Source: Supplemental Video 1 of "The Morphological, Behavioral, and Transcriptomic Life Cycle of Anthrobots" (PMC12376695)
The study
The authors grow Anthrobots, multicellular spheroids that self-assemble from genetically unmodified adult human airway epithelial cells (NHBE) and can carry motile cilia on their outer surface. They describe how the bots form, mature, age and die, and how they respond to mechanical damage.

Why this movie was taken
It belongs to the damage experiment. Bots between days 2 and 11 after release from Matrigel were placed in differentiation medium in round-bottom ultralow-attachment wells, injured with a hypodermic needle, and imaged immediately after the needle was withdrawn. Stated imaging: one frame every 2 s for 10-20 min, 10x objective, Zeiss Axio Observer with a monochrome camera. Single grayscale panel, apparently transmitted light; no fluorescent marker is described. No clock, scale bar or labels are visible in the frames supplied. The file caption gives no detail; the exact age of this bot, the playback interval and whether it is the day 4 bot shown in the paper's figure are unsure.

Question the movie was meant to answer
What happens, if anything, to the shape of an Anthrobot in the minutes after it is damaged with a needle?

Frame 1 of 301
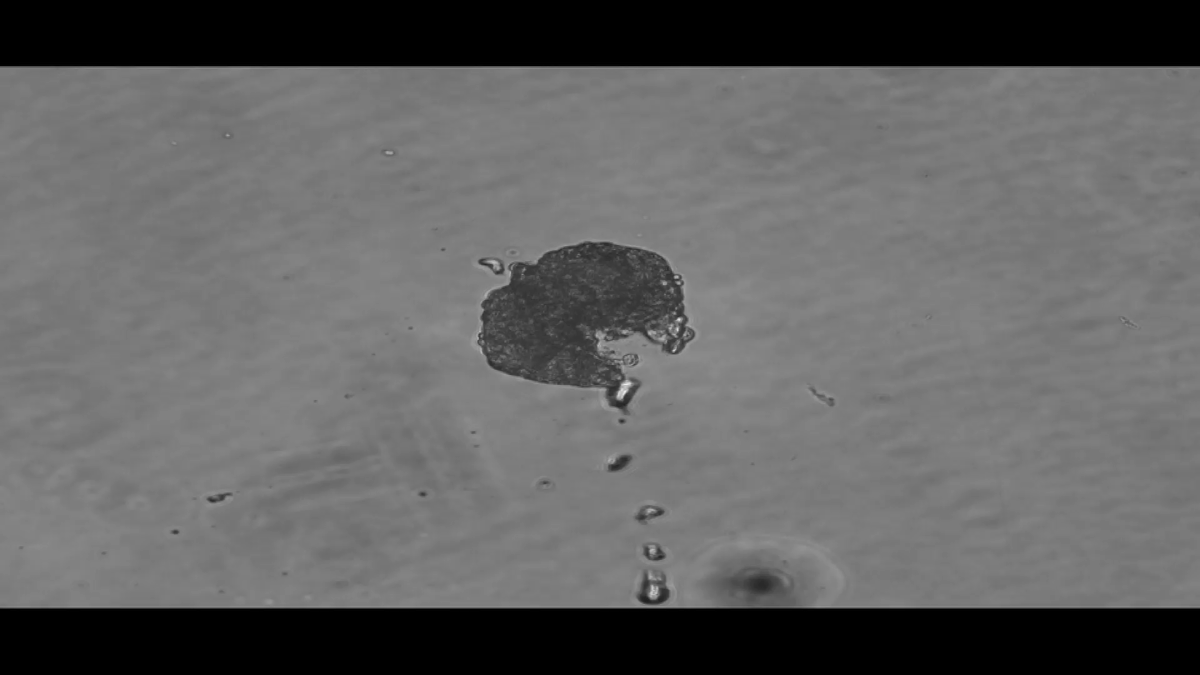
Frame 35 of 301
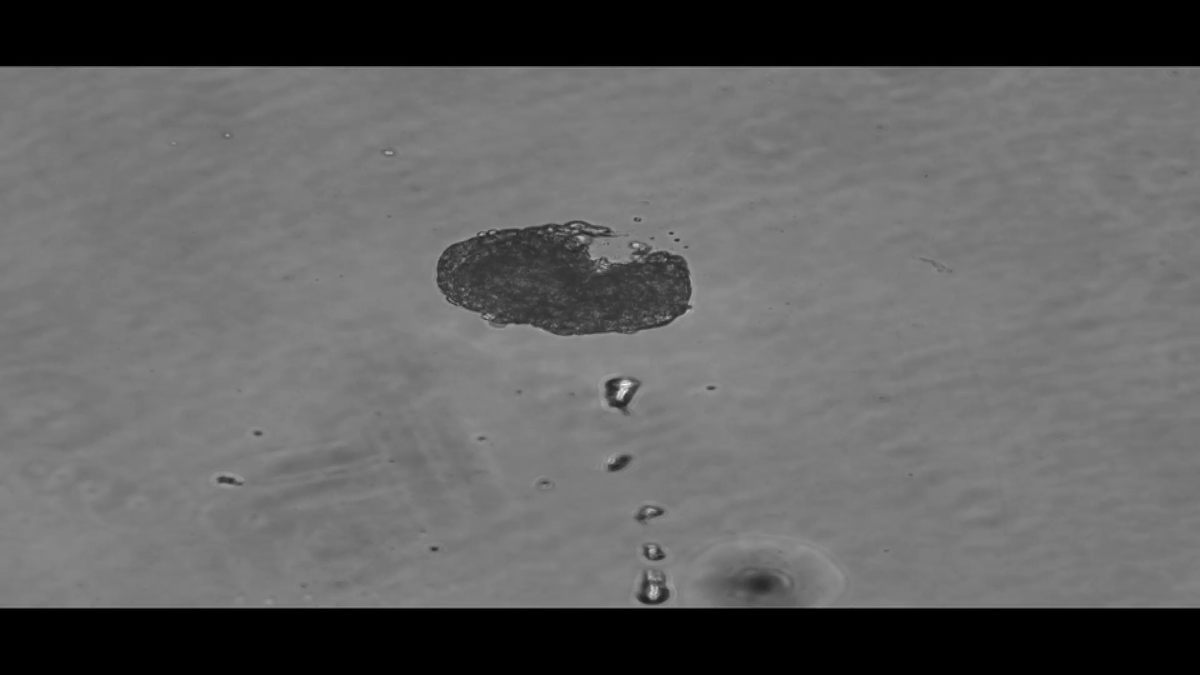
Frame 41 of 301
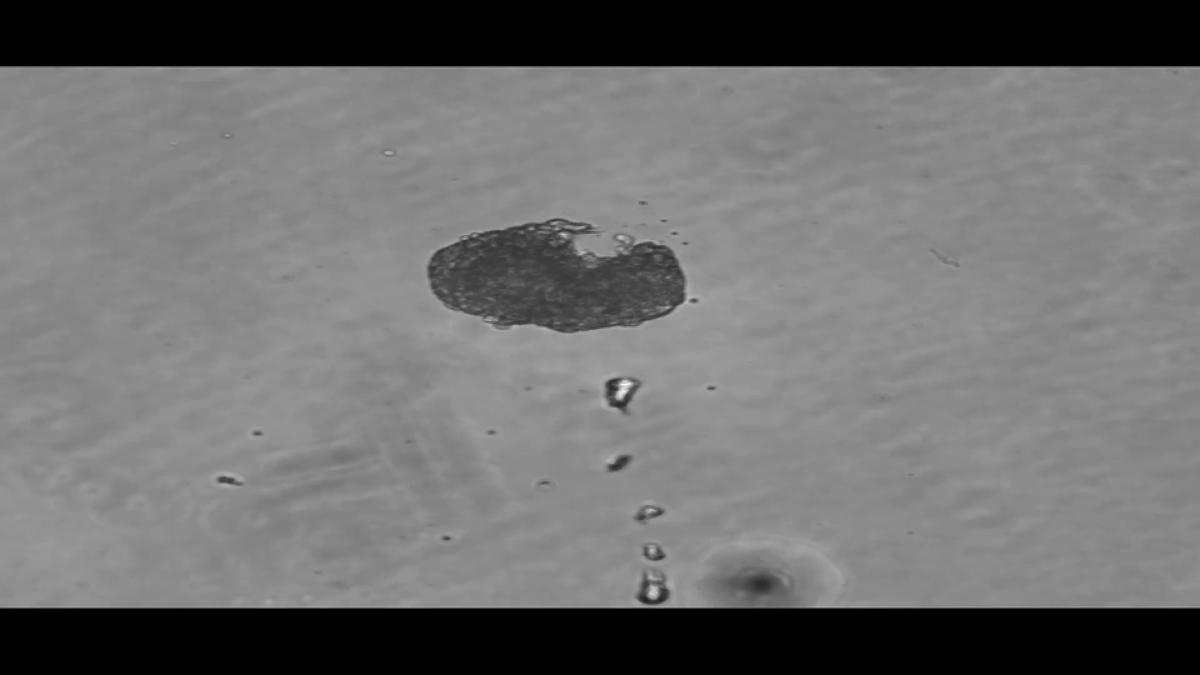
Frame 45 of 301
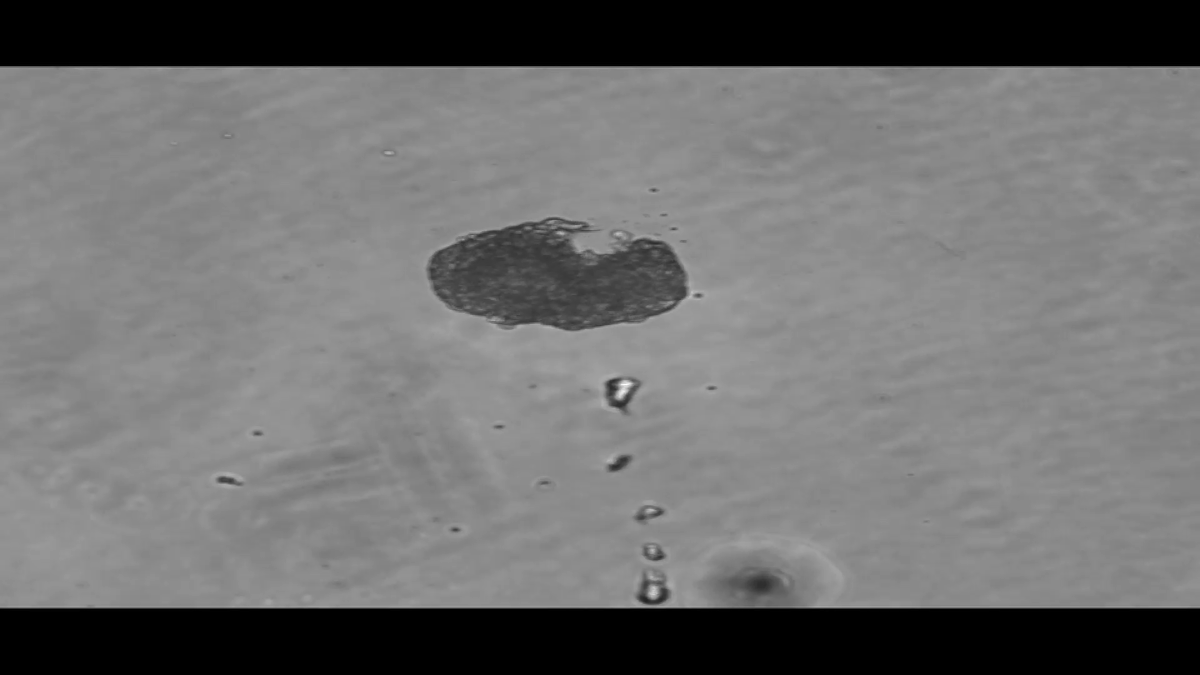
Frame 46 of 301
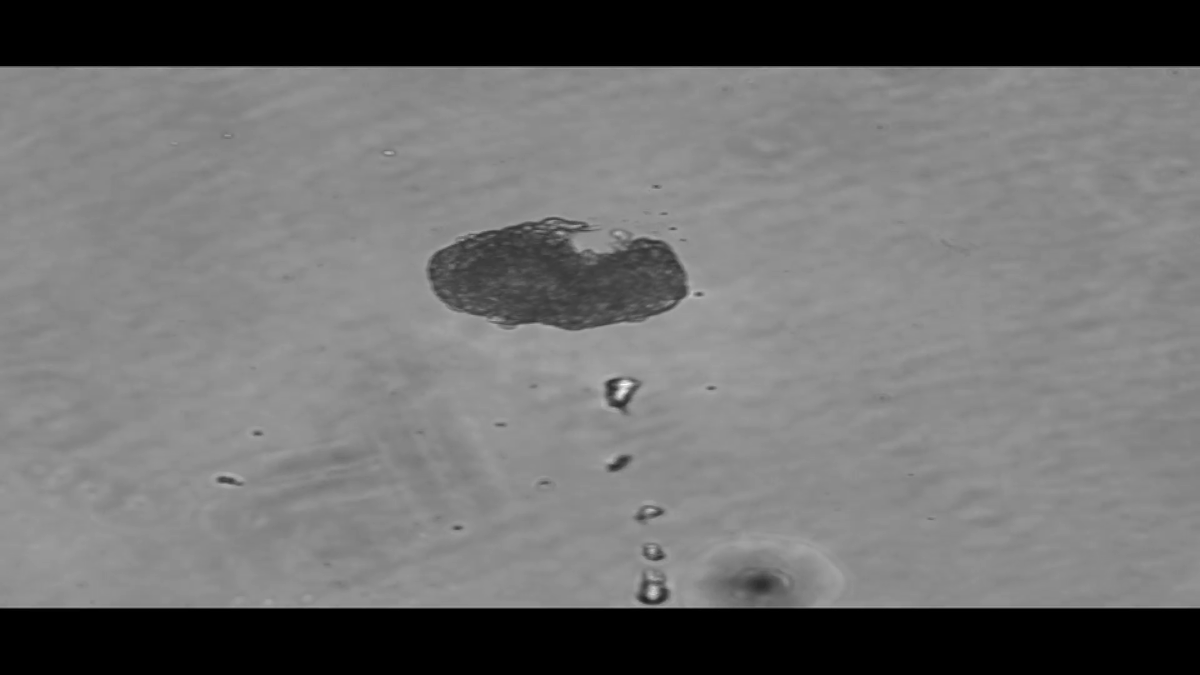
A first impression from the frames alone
Closure appears to start after a delay of about one and a half minutes. Seen: while the bot spins and then slows (frames 1-46) the gap stays about as deep and the lobe angle holds or opens slightly. Credible narrowing appears between frames 46 and 66 and is plain by frame 106. Inference: a simple elastic body released from a needle should recover fastest at once, so a lag followed by slowing closure would favour a process that must be switched on, such as calcium-triggered actomyosin assembly, or a restraint that is removed. The early rotation makes this stretch the hardest to measure, and some recoil may have preceded the first frame.

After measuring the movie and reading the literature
A cut Anthrobot waits before its gap closes
In one film of one needle-cut ball of human airway cells, the gap kept about the same size and the two lobes bent some 3 degrees further apart for roughly the first 50-60 seconds, then closure began; why there was a wait was not tested.

Everything here rests on one bot in one film. Whether other bots do the same, whether the bot tilts out of view, and what drives closure could not be tested.

A needle-cut Anthrobot recovers much of its shape in this ten-minute film. The first reader thought closure began only after about ninety seconds. A wait is present, but shorter.

The film is stretched sideways about 1.77-fold compared with the paper's figure, so a turning bot seems to change shape; I corrected for this. In three of three segmentations the gap area is flat or slightly rising from frame 13 to 25, about 3,350-3,450 square pixels, then falls by about 30 per frame to frame 46 and more slowly later. A delayed exponential starts at frame 25, about 50 s, with a time constant near 3 min. The two lobes, registered by their cell texture, fold about 3 degrees further open by frames 27-29 and turn to closing at frames 27-33; rigid copies put through the same turning give at most 0.3 degrees.

Several results cut the other way. Area dips and rebounds before frame 13 in two of three segmentations. Hull deficit shows no lag unless those frames are dropped. Lobe closing is slow at first and fastest at frames 61-106, and at frame 46 the lobes are still wider apart than at the start, so the reader's description of angle and depth is fair. What fails is the late onset: by frame 46 the gap has already lost about a fifth of its area. Two earlier angle methods disagreed on size and timing, though not on sign.

Recovery that is fastest from the first recorded frame is disfavoured. That does not show a switch. Tension released at a cut can open a spheroid before slower recovery wins: laser-cut mesenchymal spheroids open for four minutes and recover over hours (PMC4958270). Tilt while turning is the strongest rival, since turning slows from 4 to under 2 degrees per frame just as closure begins. Contractile epithelium can respond after a delay (PMC12516192), but this film reports no calcium, myosin or force.

The paper reports flexing and slow return within 10-20 min, in 16 of 23 bots, and shows this bot at four undated moments. I found no time course in its text or supplement. What is left as new is the brief hold and opening in this bot.

The useful next step is the same measurement in the authors' other 22 bots, favouring those that do not turn, with and without myosin inhibition.

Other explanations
1) Geometry: out-of-plane tilt or settling while the bot turns. Likelihood about 0.3. For: turning is about 4 deg/frame to f16, 1.9 at f25-28, 0.3-0.7 after f41, so the lag ends as turning fades; lobe A's projected area drops 5% over f1-13; early registration is poorer (correlation 0.68-0.9 before f21). Against: planar turning and aspect error give at most 0.3 deg; lobe areas are steady from f13 while the gap stays flat to f25. Not excluded.
2) An active switch such as calcium then actomyosin. Likelihood about 0.15-0.2. For: the slow start and mid-course peak of lobe closure suit a build-up; Xenopus epithelium contracts after a delay that lengthens when myosin II is inhibited (PMC12516192). Against: no reporter or inhibitor here; passive recovery with several time scales can also be non-monotonic.
3) Restraint by debris or a loose flap. About 0.05. For: contact with the debris in the first frames. Against: contact gone by about f7-9.
4) Fluid swirl holding the gap open. Below 0.05: estimated viscous stress about 1e-5 Pa at 2 deg/s (not measured).
5) Exposure or focus step. Rejected as cause: area decline starts at f25, before the step, with similar slope across it.
6) Simple elastic spring-back, fastest at once. Disfavoured for the recorded time by area and angle; hull deficit from f5 does not need a lag, and recoil before frame 1 is unseen.

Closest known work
Nearest opened: PMC4958270, laser-cut mesenchymal spheroids. Same: a cut spheroid opens spontaneously in the first minutes. Differs: opening above 70 deg over 4 min, recovery over hours to days. New here: small opening (about 3 deg) followed by closure within the same ten minutes, in one airway-cell bot.
PMC12376695 (source, opened): recovery within 10-20 min, no kinetics found.
PMC8017755 (opened): Stentor folds around its wound in about 100-250 s; a single cell, no lag seen in the passages read.
PMC12516192 (opened): delayed contraction of Xenopus epithelium after cell lysate; not a spheroid wound.
PMC3820245 (opened): two signalling phases in Xenopus embryo wounds; molecular.
PMC10811512 (opened): passages found concern neural scratches, not injured bots.
PMC4309897 (abstract only): edge forces first point away from a gap in a flat sheet, then change.

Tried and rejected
Segmentation that masked too much debris replaced. Points at the back notch lost tracking before f13. Cumulative flow angle superseded by lobe registration, because its rigid control drifted 0.9 deg. My earlier statement that closure as a whole is fastest at first holds for gap area only, and is withdrawn for lobe angle. Exposure step, aspect error and planar rotation rejected as causes. Checks failed.

